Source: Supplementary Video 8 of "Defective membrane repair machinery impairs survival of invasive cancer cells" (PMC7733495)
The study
The authors culture MDA-MB-231 human breast cancer cells on glass coated with collagen I fibrils, film them, and test what annexins A5 and A6 (proteins that bind membranes when calcium is present) do in these cells, using shRNA knock-down and laser injury.

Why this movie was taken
It shows cells in which both AnxA5 and AnxA6 were knocked down by lentiviral shRNA, on collagen I, as a counterpart to a similar movie of MDA-MB-231 cells without the knock-down. Cells were loaded with Fluo-4-AM (shown in grey), a dye that is weakly fluorescent at resting calcium and brighter when calcium inside the cell rises, for example if outside medium enters. Single panel, widefield fluorescence; no laser wound is described for this experiment. Field width 150 µm; playback 10 frames per second. The methods give one image every 30 s for 2 h, but the file has only 90 frames and no printed clock, so its exact interval and the part of the recording shown are unsure.

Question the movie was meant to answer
Does the calcium signal in individual cells change over time on collagen I, and if so in which cells and with what time course?

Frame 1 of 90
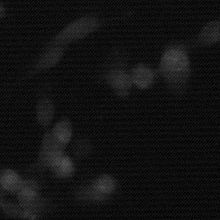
These MDA-MB-231 breast cancer cells, depleted of annexins A5 and A6, are holding their cytosolic calcium low while they sit on collagen I fibrils. Such cells normally keep free calcium near 100 nM against more than a millimolar outside, using plasma-membrane and ER pumps, so even a small membrane tear lets calcium rush in and Fluo-4 brighten. In other work, annexins A5 and A6 bind exposed phosphatidylserine as calcium enters and help seal such tears. Cells pulling themselves along stiff fibrils may strain their membranes enough to tear them; without these annexins, a tear would probably stay open, and calcium would stay high or the dye would leak away. Signalling through channels or ER release could also raise calcium, but would more likely give brief, reversible spikes.

At the start, roughly a dozen cells all show weak Fluo-4 signal, and none stands out as flooded with calcium. Some are stretched and slender, as expected of cells spread along the matrix, while others are compact and rounded. The rounded cells are somewhat brighter, but widefield light sums through their greater thickness, and dye loading varies, so this need not mean higher calcium. Each cell's own starting level is therefore the baseline for judging later change.

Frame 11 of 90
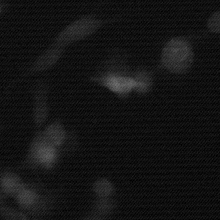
The left-hand cell of the central pair raises its cytosolic calcium twice. A modest rise in frame 5 lifts the pair's Fluo-4 signal by about a third and is gone by 7. A larger one appears between frames 10 and 11 and lifts it by about two-thirds. Light summed over the whole pair goes up, which rounding alone would not do in widefield, so higher calcium is the likelier reading, and the signal also picks out a thin, tapering process. The touching neighbour does not brighten comparably in frame 11, so the trigger seems to lie within one cell rather than in the shared medium. Calcium may be entering through a tear made as the cell pulls on collagen, or through channels or ER release; the quick recovery after frame 5 argues against a lasting leak then, but frame 11 does not yet show one.

In the neighbouring left cluster, the lower cell draws into a compact, brighter body. It was similarly bright at the start, and the cluster's summed signal barely changes, so gathered thickness explains this. The large round cell retracts its trailing part without brightening, and the slender cells stay at baseline, so moving or changing shape does not by itself raise calcium here.

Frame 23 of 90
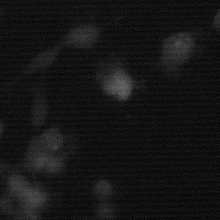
The left-hand cell of the central pair does not keep its Fluo-4 signal high: it falls more than halfway by frame 13 and most of the way by 15. That fits a brief calcium signal, or a small tear resealed quickly, better than a tear left open, and shows that annexin-depleted cells can recover.

The pair then fires again in separate pulses. Its summed signal rises in frame 17, in both bodies, and eases by 19; it rises again in 20, most strongly in a tapered central part, falls by 22, and starts up once more in 23. From frame 21 the two cells draw together into one compact mass, so it becomes hard to say which of them fires, but crowding alone should not add to the summed light. Repeated, partly reversed rises suggest channel or ER signalling, or recurrent small tears.

Elsewhere, the lower cell of the cluster spreads and dims, supporting thickness as the cause of its earlier brightness. The upper slender cell shortens and rounds, and the large round cell extends a faint protrusion, neither with a clear calcium rise.

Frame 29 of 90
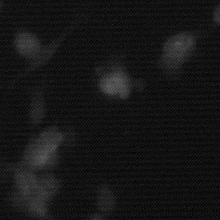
The central pair now gives its strongest calcium transient so far: its Fluo-4 signal jumps at frame 24, strongest in the left-hand body, and falls over the next two frames to about its earlier level. The summed signal rises by more than half, so thickness explains it poorly. A second, smaller rise follows in frames 27 and 28, this time in a wedge on the other side of the mass, and is over by 29. The change of place suggests that both cells can fire, each for a few frames. Such repeated, quickly reversed rises fit ER or channel signalling, or small tears that reseal despite annexin depletion; Fluo-4 alone cannot tell which. Clearance was probably by calcium pumps.

The rounded upper cell moves about 28 µm between frames 23 and 24, to the far side of its slender neighbour, then slows to a near stop over two more frames. The large round cell barely moves in that step, so no long gap in the recording explains it. It is too abrupt for ordinary crawling if frames are 30 s apart, so the cell probably lost adhesion and recoiled or was carried over. It shows no calcium surge, so even abrupt displacement need not breach the membrane. In the left cluster, one cell brightens modestly as it becomes more compact, so thickness may suffice.

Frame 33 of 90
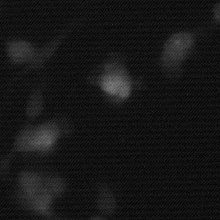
The central pair keeps producing short, reversible calcium rises. Fluo-4 climbs from frame 29 to 31, concentrating in the wedge along one side of the mass, falls back by frame 32, then rises again in frame 33, now brightest in the left-hand body. Each time the light summed over the pair grows by about a third, so overlap and shape change alone do not account for it, and the shift of the brightest region probably means that the two cells fire at different moments. The first rise is over within one frame, which argues against a lasting leak. ER release, channel openings or small, quickly resealed tears all remain possible, and frame 33 does not yet show a recovery.

In the left cluster, the cell mass pulls away from the large cells below and rearranges: one part spreads sideways, a faint process trails from it, and the other gathers into a brighter body. Overlap or compaction may account for that brightening. The rounded upper cell drifts about 8 µm away from its slender neighbour without brightening, so movement still does not require a detectable calcium rise.

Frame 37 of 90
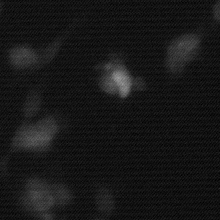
The two cells of the central pair fire almost together, recover, and then one fires alone. The left-hand body, which led in frame 33, is still bright in frame 34 as the wedge on the other side brightens too. Both then drop within one frame, by 35, and are low by 36, too quick and too complete for an open tear. In frame 37 Fluo-4 jumps again, now mostly in the wedge, while the rest of the lower body stays much dimmer. A short process beside the wedge and the upper lobe brighten with it; the process also showed in frame 34 and nearly vanished between. That shared timing favours calcium over thickness, and probably means one cell fires while its partner stays low. Repeated firing fits ER or channel signalling, but recurrent, resealed tears remain possible.

In the left cluster, the compact body spreads and dims, consistent with thickness having caused its earlier brightness. The other cells shift or reshape slightly without a calcium surge, so the activity remains local to the pair.

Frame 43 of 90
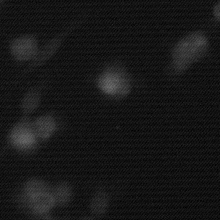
One cell of the central pair fires again, in what now looks like a repeating calcium rhythm. Fluo-4 in the wedge falls within two frames of the frame 37 peak, stays low in frame 39, and rises again in frame 41 in the same wedge, with the side process reappearing. Wedge peaks at frames 31, 34, 37 and 41 are three to four frames apart. That spacing and the repeated shape favour oscillating ER release with channel refilling over chance tears, although four peaks are few and recurrent strain could also be periodic. In frame 42 the wedge dims while the neighbouring left-hand body brightens across its whole rounded form, then it too fades in frame 43. The partner has probably fired one frame later. In frame 33 it fired one frame earlier than the wedge, so neither cell consistently leads.

The left cluster's two lobes resolve into separate rounded bodies, abruptly between frames 42 and 43, as a faint trailing process disappears. The lower body brightens as it compacts, with little change in the cluster's summed signal, so lost adhesion and greater thickness probably suffice. The other cells drift without a clear calcium rise.

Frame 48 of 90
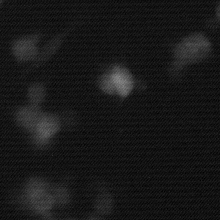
The same cell of the central pair fires twice more, which strengthens the case for a calcium oscillation. Fluo-4 jumps in the wedge and side process in frame 44, holds through 45, falls to a low in 47, then rises again in 48. Wedge peaks now come at frames 34, 37, 41, 45 and 48, three to four frames apart, about two minutes if frames are 30 s apart. That regularity, and the recurring shape, fit cycles of ER release and reuptake better than chance tears, though rhythmic entry through channels is equally possible. The low between rises shows that its calcium clearance still works. The partner shows no comparable rise of its own here.

In the left cluster, the bodies rejoin abruptly in frame 44, and a faint process reappears beside them, so the lost adhesion I inferred at frame 43 was at most brief; the cells probably stayed tethered. One lobe then stretches downward, and in frame 48 shortens and brightens, which compaction could explain. The upper right cell thins its rear into a tail without a calcium surge.

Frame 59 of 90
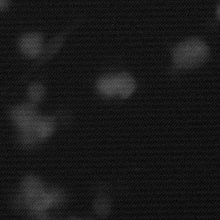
The oscillating cell of the central pair fires twice more, at a slower beat. Its Fluo-4 signal has recovered from the frame 48 rise by frame 50, climbs slightly in 52, jumps on the same side of the mass in 53, and is low again by 55. It jumps once more in 58, bright on that side for a single frame, and is nearly back down by 59. These intervals of five frames are longer than the earlier three to four. A slowing rhythm could reflect weaker receptor-driven ER release or slower store refilling, though frames this sparse could also misrepresent a faster one. An irreparable tear remains unlikely, because calcium keeps returning to a low level.

By frame 59 the pair stretches into two similarly bright lobes, so the cells overlap less and the firing lobe is close to its low level.

In the left cluster, the lower lobe dims as the mass spreads, fitting reduced thickness, although a small calcium rise ending there is possible. The upper right cell retracts its tail and rounds up without brightening, so this retraction needs no detectable sustained calcium rise.

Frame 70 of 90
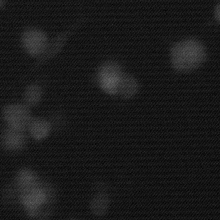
The oscillating cell, now identifiable as the right-hand member of the central pair, keeps an even beat: its Fluo-4 signal is low in frame 61, high in 63, low in 65 and 66, high in 68 and low again in 70. With the rise at 58, these peaks stand five frames apart, so the slower rhythm holds. Its rounded outline is similar at high and low signal, which favours calcium over thickness.

The partner fires too. It brightens in frame 63 at least as strongly as its neighbour, and in 64 it is still the brighter cell when the right-hand one is already low; by 65 both are low. Overlap alone would not outlast the neighbour's signal, so this is probably the partner's own transient. A smaller one may follow in 70, though its shape changes then. A shared trigger or signalling between the cells could explain the joint rise at 63, but in frame 68 the right-hand cell fires mostly alone. Continued cycling fits ER release and refilling or rhythmic channel entry better than chance tears, and calcium clearance still works in both.

In the left cluster, the mass separates into three rounded lobes without a clear calcium rise. The upper right cell stays round and steady, so the activity remains local to the pair.

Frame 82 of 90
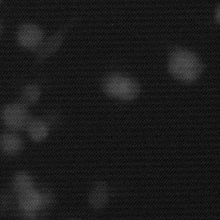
The right-hand cell of the central pair keeps cycling its cytosolic calcium: Fluo-4 is low in frame 72, peaks in 73, is still raised in 74, low in 75, and high again in 78 and 79. Its rounded outline barely changes. The peaks at 68, 73 and 78 keep the five-frame spacing, so the beat has stayed slower than the three to four frames seen earlier in the movie. Each return to low signal shows that calcium clearance still works without annexins A5 and A6.

The partner is less active here. It dims from frame 70 to 72, brightens modestly by 76, and then stays at about that level through 80, whether its neighbour is low or high. So it does not alternate with the right-hand cell in this interval, and rounding up against it, with overlap near the contact, may explain the change. By frame 82 the cells have merged into one compact outline, and their signals cannot be separated.

The left cluster's lobes separate further and the upper right cell drifts about 7 µm, both without a calcium surge.

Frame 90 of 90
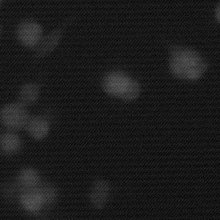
Both cells of the central pair fire once more and recover, so calcium clearance works in each to the end of the movie. The right-hand cell's Fluo-4 is low in frame 83, bright across its whole rounded body in 85, mostly down by 86 and low in 87. This peak comes seven frames after the one at 78, and no further one appears by frame 90, so its rhythm has slowed again, unless the brief overlap near frame 82 hid a rise.

The partner starts to brighten in 87, jumps in frame 88 while the right-hand cell stays low, and is back near its earlier level by 89 and 90. The pair's summed signal rises with it, so this is a clear calcium transient in the second cell rather than overlap. It follows its neighbour by three frames, whereas at 63 the two rose together, so a fixed relay from one to the other is not supported, though looser coupling remains possible.

The other cells shift slightly at steady signal. Overall, two touching cells fire repeatedly, one of them rhythmically, and none stays flooded. Cycling ER release or channel entry fits best, but without a tear marker, small resealed tears, and any effect of annexin loss, remain unresolved here.

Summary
These annexin A5/A6-depleted MDA-MB-231 cells mostly keep cytosolic calcium low and steady while moving and reshaping on collagen I, but two touching cells repeatedly raise their calcium and clear it again. Frames may be 30 s apart (about 45 min in all), but this is uncertain. All cells begin with weak Fluo-4 signal. The left-hand cell of the central pair rises modestly at frame 5 and strongly at 11; the pair rises again at 17, 20 and, most strongly, 24. From about frame 28 one side of the pair, later identifiable as the right-hand cell, peaks at 28, 31, 34, 37, 41, 45, 48, 53, 58, 63, 68, 73, 78 and 85. The partner fires less often, most clearly at 33, 42, 63 and 88. Assignment is least certain before frame 59, while the cells overlap. Each rise falls back within a few frames, probably through calcium pumps. Cycling ER release or channel entry is the likeliest source; small, resealed tears remain possible. Elsewhere, cells round up, retract tails and rearrange without a clear calcium surge, and modest brightening mostly follows compaction.

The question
The movie answers this partly. Calcium almost certainly changes over time in both members of the central pair. The right-hand one oscillates: its outline stays similar while Fluo-4 alternates between low and high (frames 61–70, 72–79 and 83–87), and its interval lengthens from three to four frames, to five from frame 48 to 78, then seven. Its partner fires on its own at 88, and stays bright at 64 after its neighbour has fallen. Rises reverse within one to three frames. The other cells show no clear calcium transient, and no cell stays flooded (compare frames 1 and 90); the empty field brightens slowly throughout, so a slow overall rise is not evidence of calcium. In the matched movie of cells without the knock-down, one pair also brightens for about five frames and recovers, so brief calcium rises are not peculiar to annexin loss. With so few cells, different display settings and no tear marker, the two movies cannot show what annexin loss does, and this one cannot identify the calcium source.

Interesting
First, one cell keeps a regular beat that slows over the movie, while most neighbours stay quiet. I am confident of the repeated rises and of the longer intervals between those seen, but sparse sampling could alias a faster rhythm. Weaker receptor drive or slower store refilling could slow it. Image every 1–2 s, then compare calcium-free medium, store depletion with thapsigargin, and a membrane-impermeant dye that would report tears.

Second, the partner fires too, sometimes a frame before its neighbour (33), sometimes with it (63), sometimes one to three frames after (42, 88). This variable order argues against a fixed relay, but a shared trigger or loose coupling through gap junctions or released ATP remains possible. My confidence in the partner's own firing is high at 88 and moderate earlier, because the cells overlap. Use a ratiometric calcium sensor with confocal imaging, then block gap junctions or degrade ATP with apyrase.

Third, the upper cell jumps about 28 µm between frames 23 and 24, and others round up or retract tails, without a calcium surge. Detachment may therefore spare the membrane or be resealed too fast to see. The jump is clear, and the large round cell hardly moves in the same step, so missing frames are an unlikely explanation, but confidence in the mechanism is low. Film faster with timestamps, adhesion and membrane markers, and a tear dye, in control and knock-down cells.

